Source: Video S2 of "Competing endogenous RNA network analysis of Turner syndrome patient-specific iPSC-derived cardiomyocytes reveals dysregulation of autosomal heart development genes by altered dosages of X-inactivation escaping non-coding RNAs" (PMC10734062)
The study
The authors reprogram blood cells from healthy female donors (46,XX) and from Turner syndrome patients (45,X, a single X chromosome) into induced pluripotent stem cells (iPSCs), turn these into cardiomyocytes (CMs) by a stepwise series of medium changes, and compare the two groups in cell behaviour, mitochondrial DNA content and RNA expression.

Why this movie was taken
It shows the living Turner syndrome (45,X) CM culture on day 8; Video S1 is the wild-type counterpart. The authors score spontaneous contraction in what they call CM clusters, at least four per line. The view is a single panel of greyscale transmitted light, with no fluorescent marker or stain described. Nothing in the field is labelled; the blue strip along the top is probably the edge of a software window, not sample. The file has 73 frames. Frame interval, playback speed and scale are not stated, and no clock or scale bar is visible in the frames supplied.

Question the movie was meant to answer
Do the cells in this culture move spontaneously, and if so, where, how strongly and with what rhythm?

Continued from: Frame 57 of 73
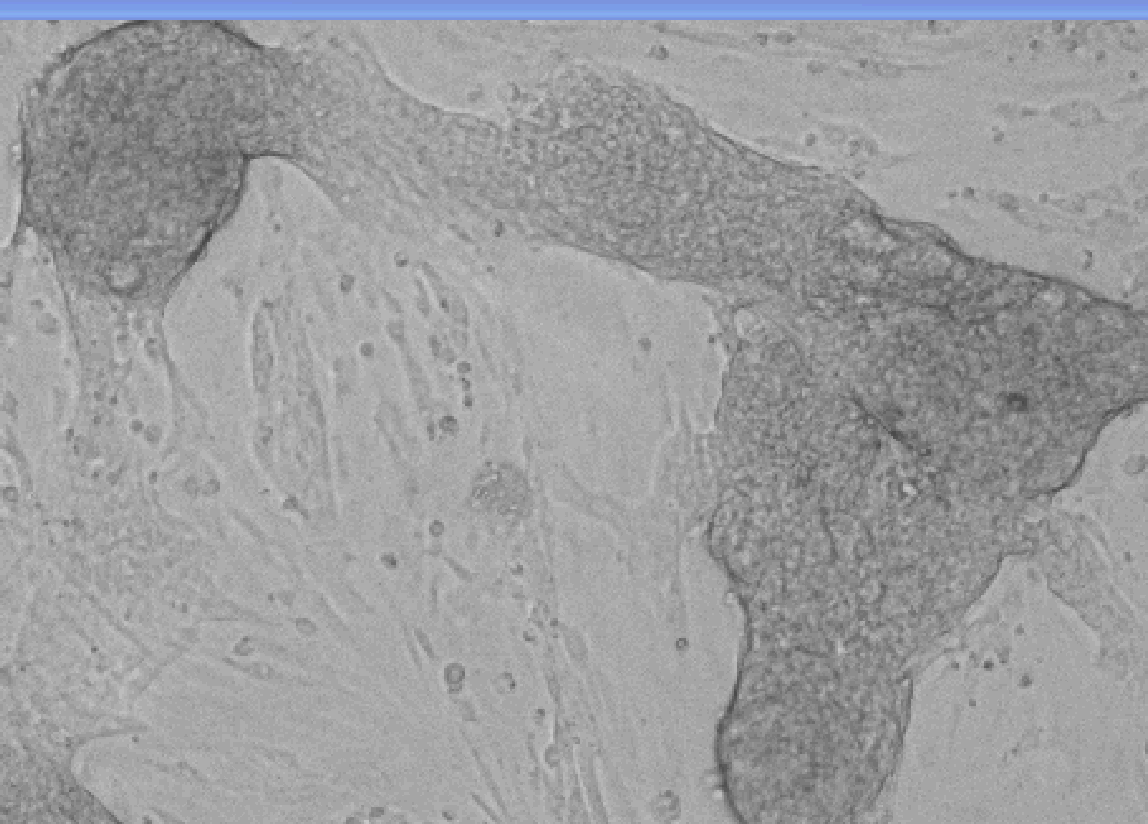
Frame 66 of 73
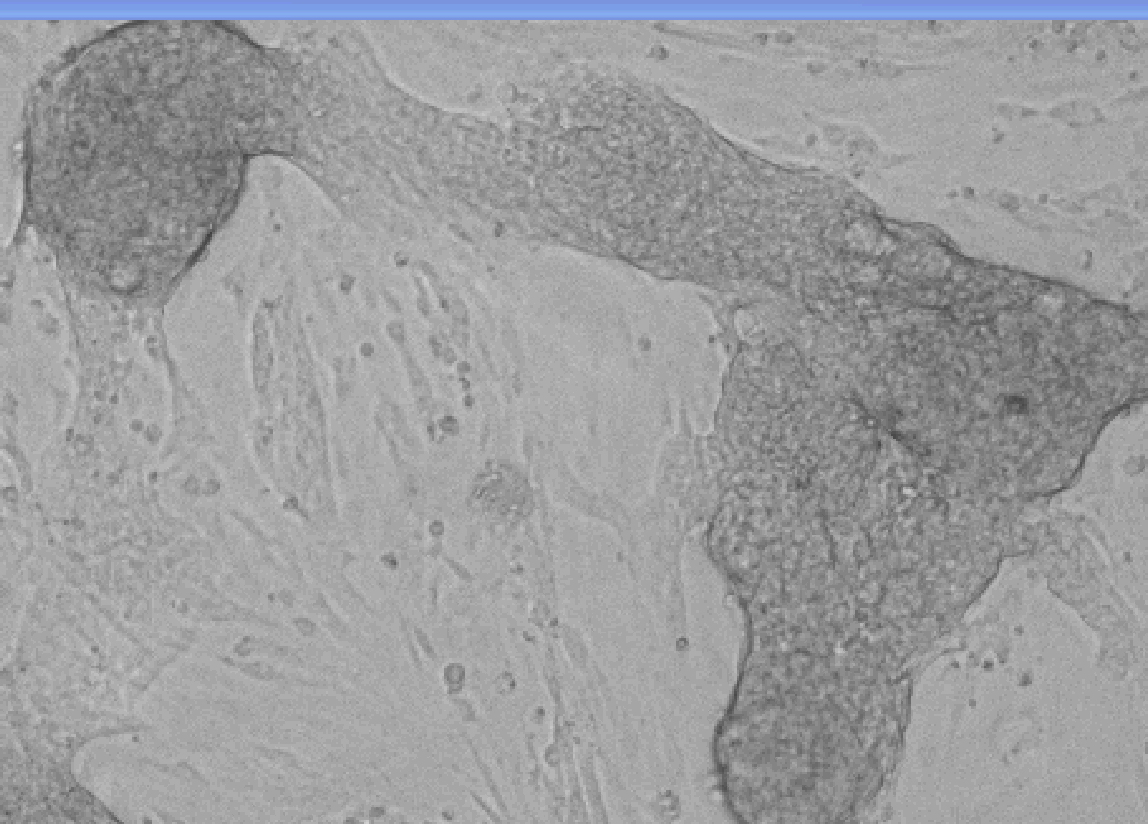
The clusters finish relaxing, rest, and start another contraction at the end of this interval. The mound's outer edge comes back in by frame 58, the broad body and dark spot settle within about two frames, and all regions hold still through frame 65. At frame 66 the mound shrinks by nearly one percent in area, the ridge by slightly more and the lobe by about one and a half percent. The mound's outer edge and lower end draw toward its centre, and the lower part of the broad body is pulled toward the lobe while the upper body changes area little. Nearby loose bodies stay put.

This is the early stage of a twitch, very like frame 11: the ends and the ridge shorten first as cardiomyocytes probably fire and release calcium, and the broad body is still being pulled. The onset comes only 10 frames after the last, so the cycle now runs slightly short after running long before frame 45. The rhythm varies by about a frame around a mean near 11.

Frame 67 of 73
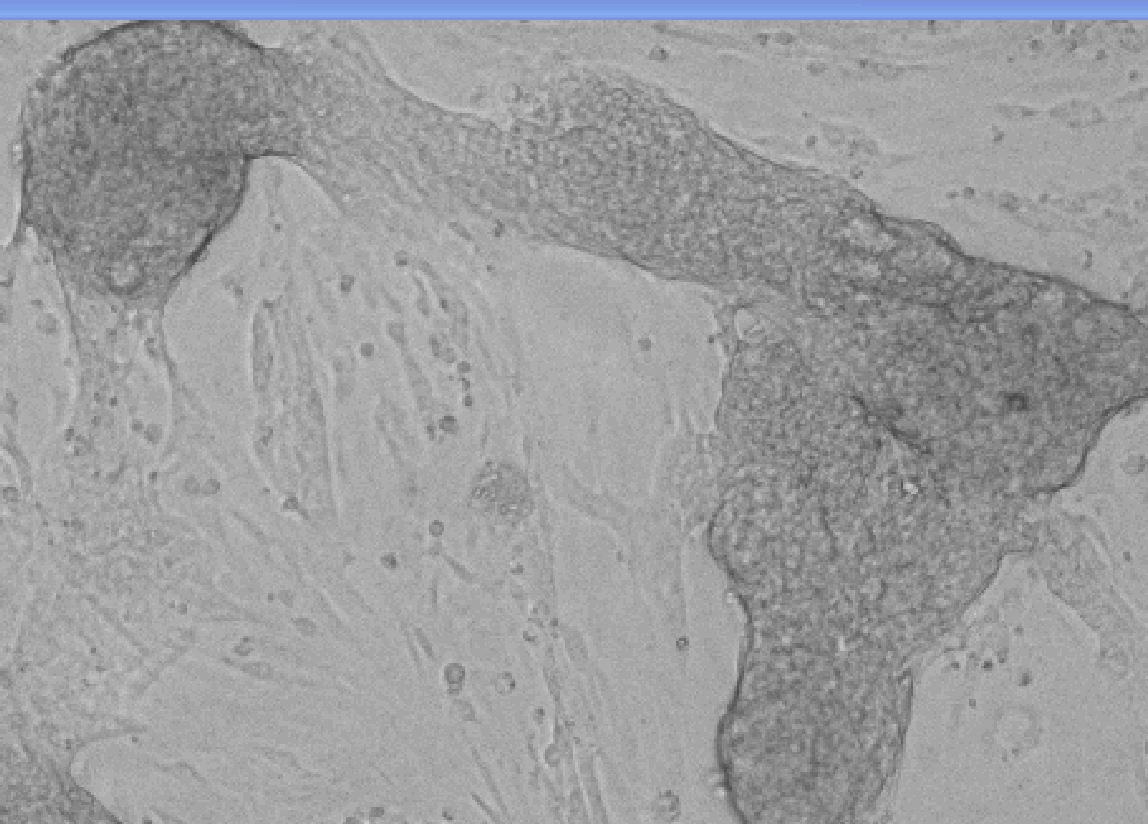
The beat that began at frame 66 reaches its strong phase. The broad body reverses and sweeps toward its upper margin, carrying the dark spot with it by more than one percent of the mound's width, and the crease opens into the stepped, gapped fold. The lobe, which had been shortening on itself, is now drawn toward the body. The neck-facing side of the mound is pulled toward the ridge while its outer edge swings back outward, so the mound is slightly stretched. The ridge is about two percent smaller in area than at rest. Loose bodies just beyond the margin stay put.

The ridge is thus probably the part holding most tension now, with mound and body dragged or stretched by it, while the mound's own shortening has passed. This repeats frames 12, 23 and 34 in form and order. Regions that began together and peak in the same sequence fit a shared trigger with local differences in timing or stiffness, though movement alone cannot separate these. Recoil should follow.

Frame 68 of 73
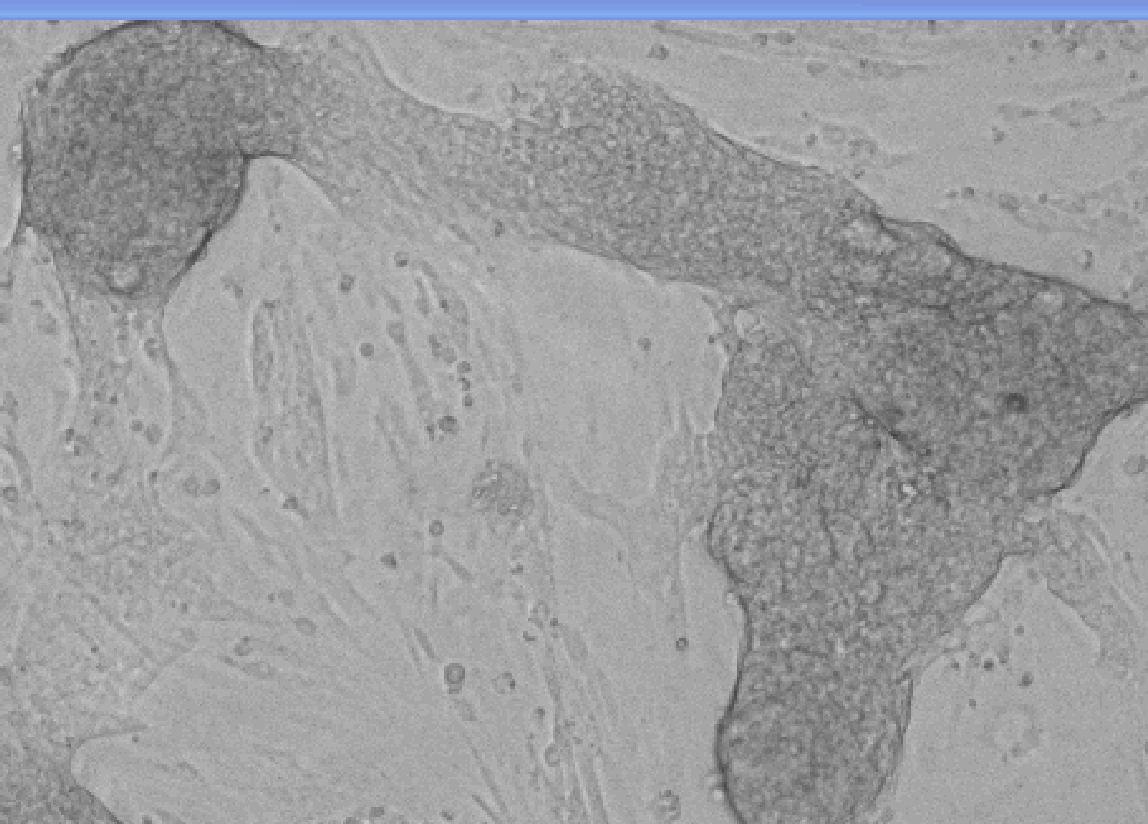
The broad body relaxes, giving back about two thirds of its displacement in one frame. The body and its dark spot slide back from the upper margin, and the crease, still gapped at frame 67, closes into one straight, thin line. The lobe returns most of the way to rest and the ridge regains most of its area. The mound's pale patch becomes round and distinct again as its neck-facing side lets go of the ridge, while its outer edge remains slightly outward, as it does late in each beat. The loose bodies beyond the margin hold still, so the tissue is recoiling, probably as calcium is cleared and cross-bridges detach.

The body's opened fold has come at frames 34, 46 and 67, with the beat of frames 56 to 57 between the last two, so these cycles run from 10 to 12 frames. Again the body and ridge are the last to settle. The steady order suggests that each beat follows the same path through the tissue, but it does not prove electrical coupling.

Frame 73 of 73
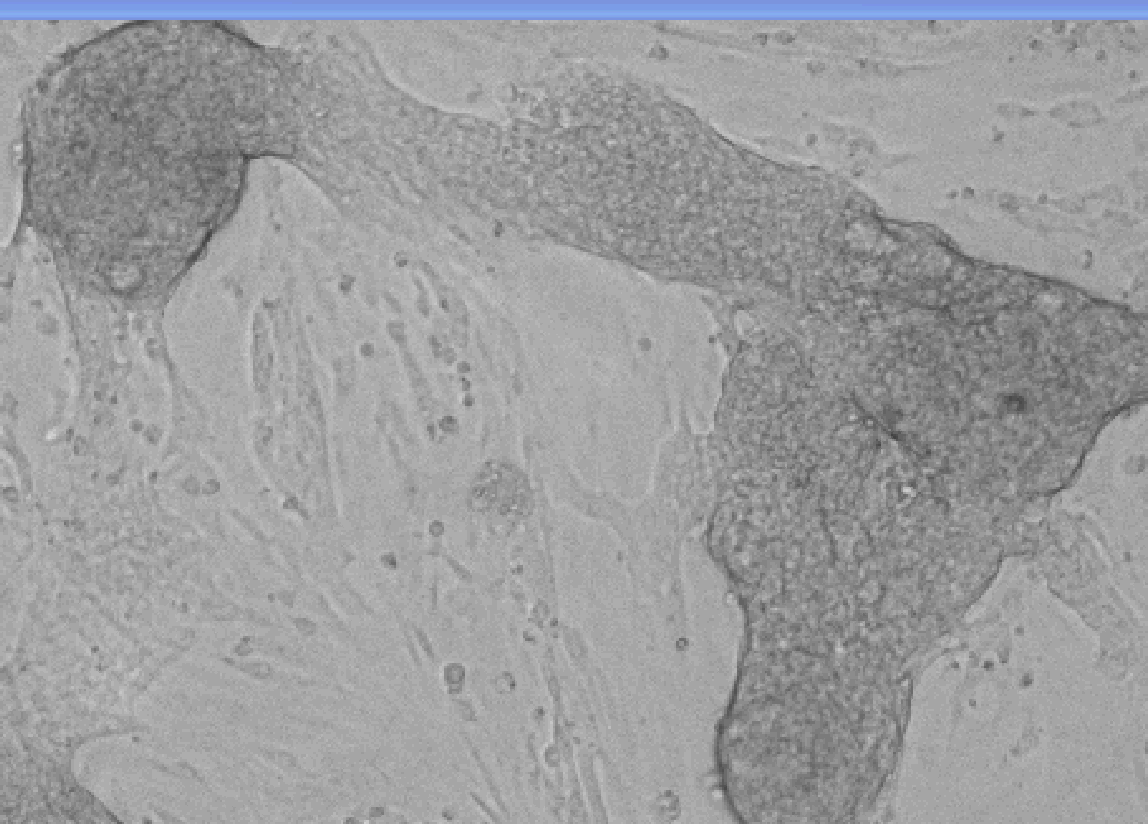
The clusters return to a diastole-like rest after the frame 67 twitch, and the movie ends there. The shift left at frame 68 fades over about two to three frames: the broad body and dark spot settle, the mound's outer edge comes in, and the crease stays closed as one thin line through frame 73. Calcium is probably low and sarcomeres relaxed while pacemaking cells drift back toward threshold; a cycle near 11 frames would put the next twitch beyond the end of the file.

Overall, this day-8 45,X culture beats spontaneously. It completes six twitches, after the tail of one already under way at the start, with first movement at frames 11, 22, 33, 45, 56 and 66. Each lasts about three frames, shrinks the ridge, lobe and mound by only one to two percent in area, and returns to the same resting shape. Mound, lobe and ridge start and the broad body sweeps last. Most flat cells stay still, and strands attached to the clusters are tugged. Joint motion does not prove electrical coupling, and any effect of losing one X chromosome needs the wild-type comparison.

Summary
Probable immature 45,X cardiomyocytes, packed into a mound, ridge, broad body and lobe, twitch weakly and then rest. Such cells usually depolarise spontaneously; calcium release shortens sarcomeres, and calcium clearance lets stretched tissue recoil. Only movement is visible here; voltage, calcium and cell identity are inferred.

The movie opens on the tail of one beat and then shows six complete twitches, with first movement at frames 11, 22, 33, 45, 56 and 66. Each takes about three frames and is followed by a still phase of about seven or eight frames. Mound, lobe and ridge shorten first, shrinking by one to two percent in area. The broad body is then swept toward its upper margin and its crease opens (frames 12, 23, 34, 46 and 67; the full sweep of the beat at 56 probably fell between frames). By then mound and lobe are usually releasing, and the ridge and body settle last. The tissue returns to the same shape each time, so the twitches leave no lasting contracture.

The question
Yes, the cells move spontaneously. Movement involves the whole connected mass, and a separate dense mass at the edge of the field moves in the same frames. Most flat cells and loose bodies stay still, while strands attached to the clusters are tugged. The beats are weak: the largest shifts are about two percent of the mound's width. The rhythm is fairly regular, near 11 frames per beat with first movements 10 to 12 frames apart. Still flat cells at every beat, and a beat spacing that varies, argue against drift or a recording artefact.

Without a frame interval there is no beat rate, and without force measurement strength stays relative. The wild-type culture of Video S1 also beats, about every nine frames of its own file, but the frame intervals are not stated, so the two rates cannot be compared. One field per genotype cannot show an effect of 45,X; replicate lines are needed.

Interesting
Mound and lobe, at opposite ends, start shortening within the same frame and let go before the middle. They may be activated early, contract more briefly, or be less loaded. In another iPSC-cardiomyocyte sheet, contraction began at several sites although excitation spread in one direction (PMC7511828), so the order of movement need not be the order of firing. Confidence is high for the order and low for its cause. Faster calcium or voltage imaging, then cutting the neck, would test this.

The broad body moves most but its upper part shortens least, and the tissue around the crease stretches as the fold opens. It may be largely passive, pulled by the ridge and upper margin. The dark spot is carried along freely, so it is no stiff anchor. Confidence is moderate. Displacement mapping with troponin T and vimentin staining, plus local stiffness measurement, would help.

The mound's outer edge is drawn in at the start of a beat and swings outward before settling. It may recoil after its own shortening, or be pulled by attached tissue beyond it. Confidence is high for the movement and low for the mechanism. Severing the attachments by laser and using traction force microscopy could separate these.

